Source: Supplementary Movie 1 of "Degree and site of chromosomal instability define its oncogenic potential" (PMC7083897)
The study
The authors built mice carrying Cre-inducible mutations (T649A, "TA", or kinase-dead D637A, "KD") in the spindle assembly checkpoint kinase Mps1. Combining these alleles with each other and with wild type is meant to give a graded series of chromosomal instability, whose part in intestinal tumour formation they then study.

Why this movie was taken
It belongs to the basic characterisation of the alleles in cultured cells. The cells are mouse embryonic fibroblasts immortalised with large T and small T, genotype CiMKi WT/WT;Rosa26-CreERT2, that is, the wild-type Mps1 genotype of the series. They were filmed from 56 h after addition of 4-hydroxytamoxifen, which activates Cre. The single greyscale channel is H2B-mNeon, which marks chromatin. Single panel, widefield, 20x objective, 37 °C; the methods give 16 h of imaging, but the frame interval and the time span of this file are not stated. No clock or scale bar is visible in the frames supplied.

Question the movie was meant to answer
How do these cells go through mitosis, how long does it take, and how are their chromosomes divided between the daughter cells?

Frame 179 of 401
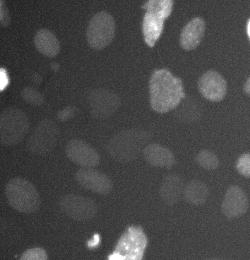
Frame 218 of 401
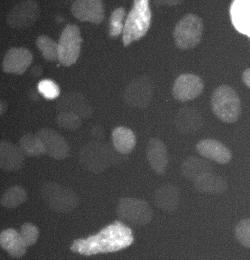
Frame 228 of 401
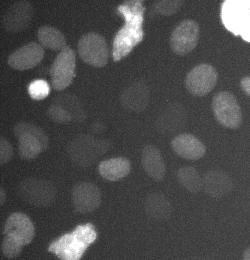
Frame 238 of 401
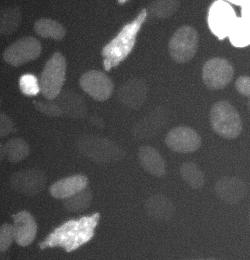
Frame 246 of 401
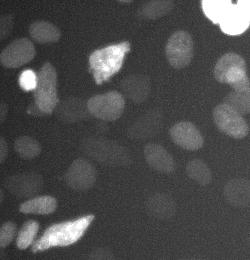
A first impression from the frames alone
A chromatin body stays condensed for about 90 frames, then becomes a round nucleus with foci without dividing. Seen: a saturated compact body, bar-like near 190, kidney-shaped at 218 and round at 228. It becomes mottled at about 263-269, then enlarges into a smooth round nucleus with bright foci by 282-286. No anaphase is visible. Inference: this resembles exit from a prolonged mitotic arrest without division (slippage). If so, it would be evidence for a sustained checkpoint in the WT line, which the fast divisions cannot supply. Mitotic entry was off-field, so a rounded or detached interphase cell that respread is the main rival.

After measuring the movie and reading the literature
Compact bright nucleus slowly reopens without dividing
One very bright, tightly packed nucleus drifted into view, stayed compact for about two hours or more and then swelled over several hours without dividing; whether it had been stuck in division or was just a rounded, non-dividing cell cannot be settled from this movie, though the second seems likelier.

A very bright, compact nucleus enters at the left edge at frame 178 and can be followed for about 200 frames. This is one cell in one movie. What is seen: it never divides in view, and its summed H2B signal is kept, about 61k while the core is clipped and 69-71k afterwards, a shortfall like that of an ordinary clipped mitosis. So it is not a corpse losing chromatin, nor a cell that halved. Its bright-core run of 124 frames, partly inflated by an overlapping neighbour at the end, is unmatched here; the next is 38. At about 2.4-2.6 min per frame, inferred from three mitoses and Fig. 1c, the fully compact phase in view is about two hours. It is not held for 90 frames and released: softer regions appear from about 224 and it swells steadily to about 340.

What is not seen is the cause. Entry was off-field, chromosome texture is clipped, and there is no cell outline or cell-cycle marker. The interpretation stays open.

I compared how fast nuclei reopen, as the time to fall to 0.55 of the first density. The body takes about 118 frames. All 7 wild-type daughters measured, from four divisions, are faster, from 4 to 69-75 frames. So is the one undivided exit in the KD/KD movie, which condenses, forms a ring and plate, and reopens as a single nucleus in about 12 frames with its signal constant. This corrects my first draft: a merged track had made the slowest daughter look twice as fast. With that fixed the body is only about 1.6 times slower than that daughter, so slow opening does not exclude slippage.

The same daughter supports the ordinary reading. After a normal division it loosens to 79, tightens to 108 and loosens again to about 65, as a single interphase nucleus. An interphase nucleus in this culture can therefore compact and reopen, though this one never became as dense as the body. Limited adhesion is known to shrink nuclei and condense heterochromatin foci (PMC8981897). I favour a rounded interphase cell at about 55%. Slippage, about 30%, keeps real support: a condensation ratio near two, bar-like shapes and no loss of signal. Reversed apoptosis has a precedent (PMC6170572) but no support here.

The paper does not mention this cell in what I read, and its measures have no place for a mitosis without anaphase. Supplementary Fig. 1 was unavailable. This is no evidence for a sustained checkpoint in the wild-type line. Unclipped raw frames 177-222 or phase contrast would settle it.

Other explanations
Mitotic arrest then slippage (~30%). For: area ratio ~2.0-2.1 resembles G2 to prometaphase in mother A (715 to 325 px); clip deficits are similar; signal conserved without division; bar-like phases at 189-196 and 212-214; minor axis 14-19 px and aspect 1.0-1.7 overlap a tumbling plate (A: 20.6x20.3 at 12, 24.8x13 at 14); possible later bud. Against: entry unseen; no chromosome arms or steady plate; slower to open than 7 of 7 WT daughters and the 1 undivided KD/KD exit. Would not by itself prove a sustained checkpoint. Reversed apoptotic condensation (~8%). For: compact, then recovers. Against: no fragments seen; the 1 corpse followed in the KD movie fragments. Other cell type or focus change (~7%). Against: ends like its neighbours, and focus does not swell a nucleus while conserving summed signal.

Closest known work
Nearest for the favoured reading: PMC8981897 (opened): keratinocytes held round on small adhesive islands have smaller nuclei and condensed heterochromatin foci. Differs: fixed human cells on patterns, no live recovery. Left as new: one live, unplanned example in a MEF, cause untested. Nearest for the rival: PMC9520339 (opened): drug-arrested fibroblasts and tumour lines die in mitosis or slip. Differs: drugs. PMC6170572 (opened): reversible nuclear condensation in anastasis, also NIH3T3; differs: death stimulus then washout. PMC3006339 (a check gave no match; abstract only): slippage versus death in drug arrest. PMC7083897 (source): timing and missegregation only.

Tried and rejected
My first comparison is withdrawn: it said the slowest WT daughter halves in ~34 frames and the body in ~70-85. The tracker had merged the two A daughters, and the body never quite halves in view (0.54-0.55 by 340). Re-measured with separation and one criterion; the slowest daughter is 69-75 frames, so the kinetic argument is weaker. Also rejected: compaction ratio (fits prometaphase, telophase and shrunken interphase alike); H2B as ploidy (expression varies); texture at 178-222 (clipped); speed alone; bud as micronucleus (overlap); partial re-brightening of the body at 244-256 (neighbour overlap at 250-254); bright nucleus at 387-401 as a replicate (file ends, clipped). In a check the B lower track failed and was taken; F upper is usable only to ~104 and A lower has watershed splits.

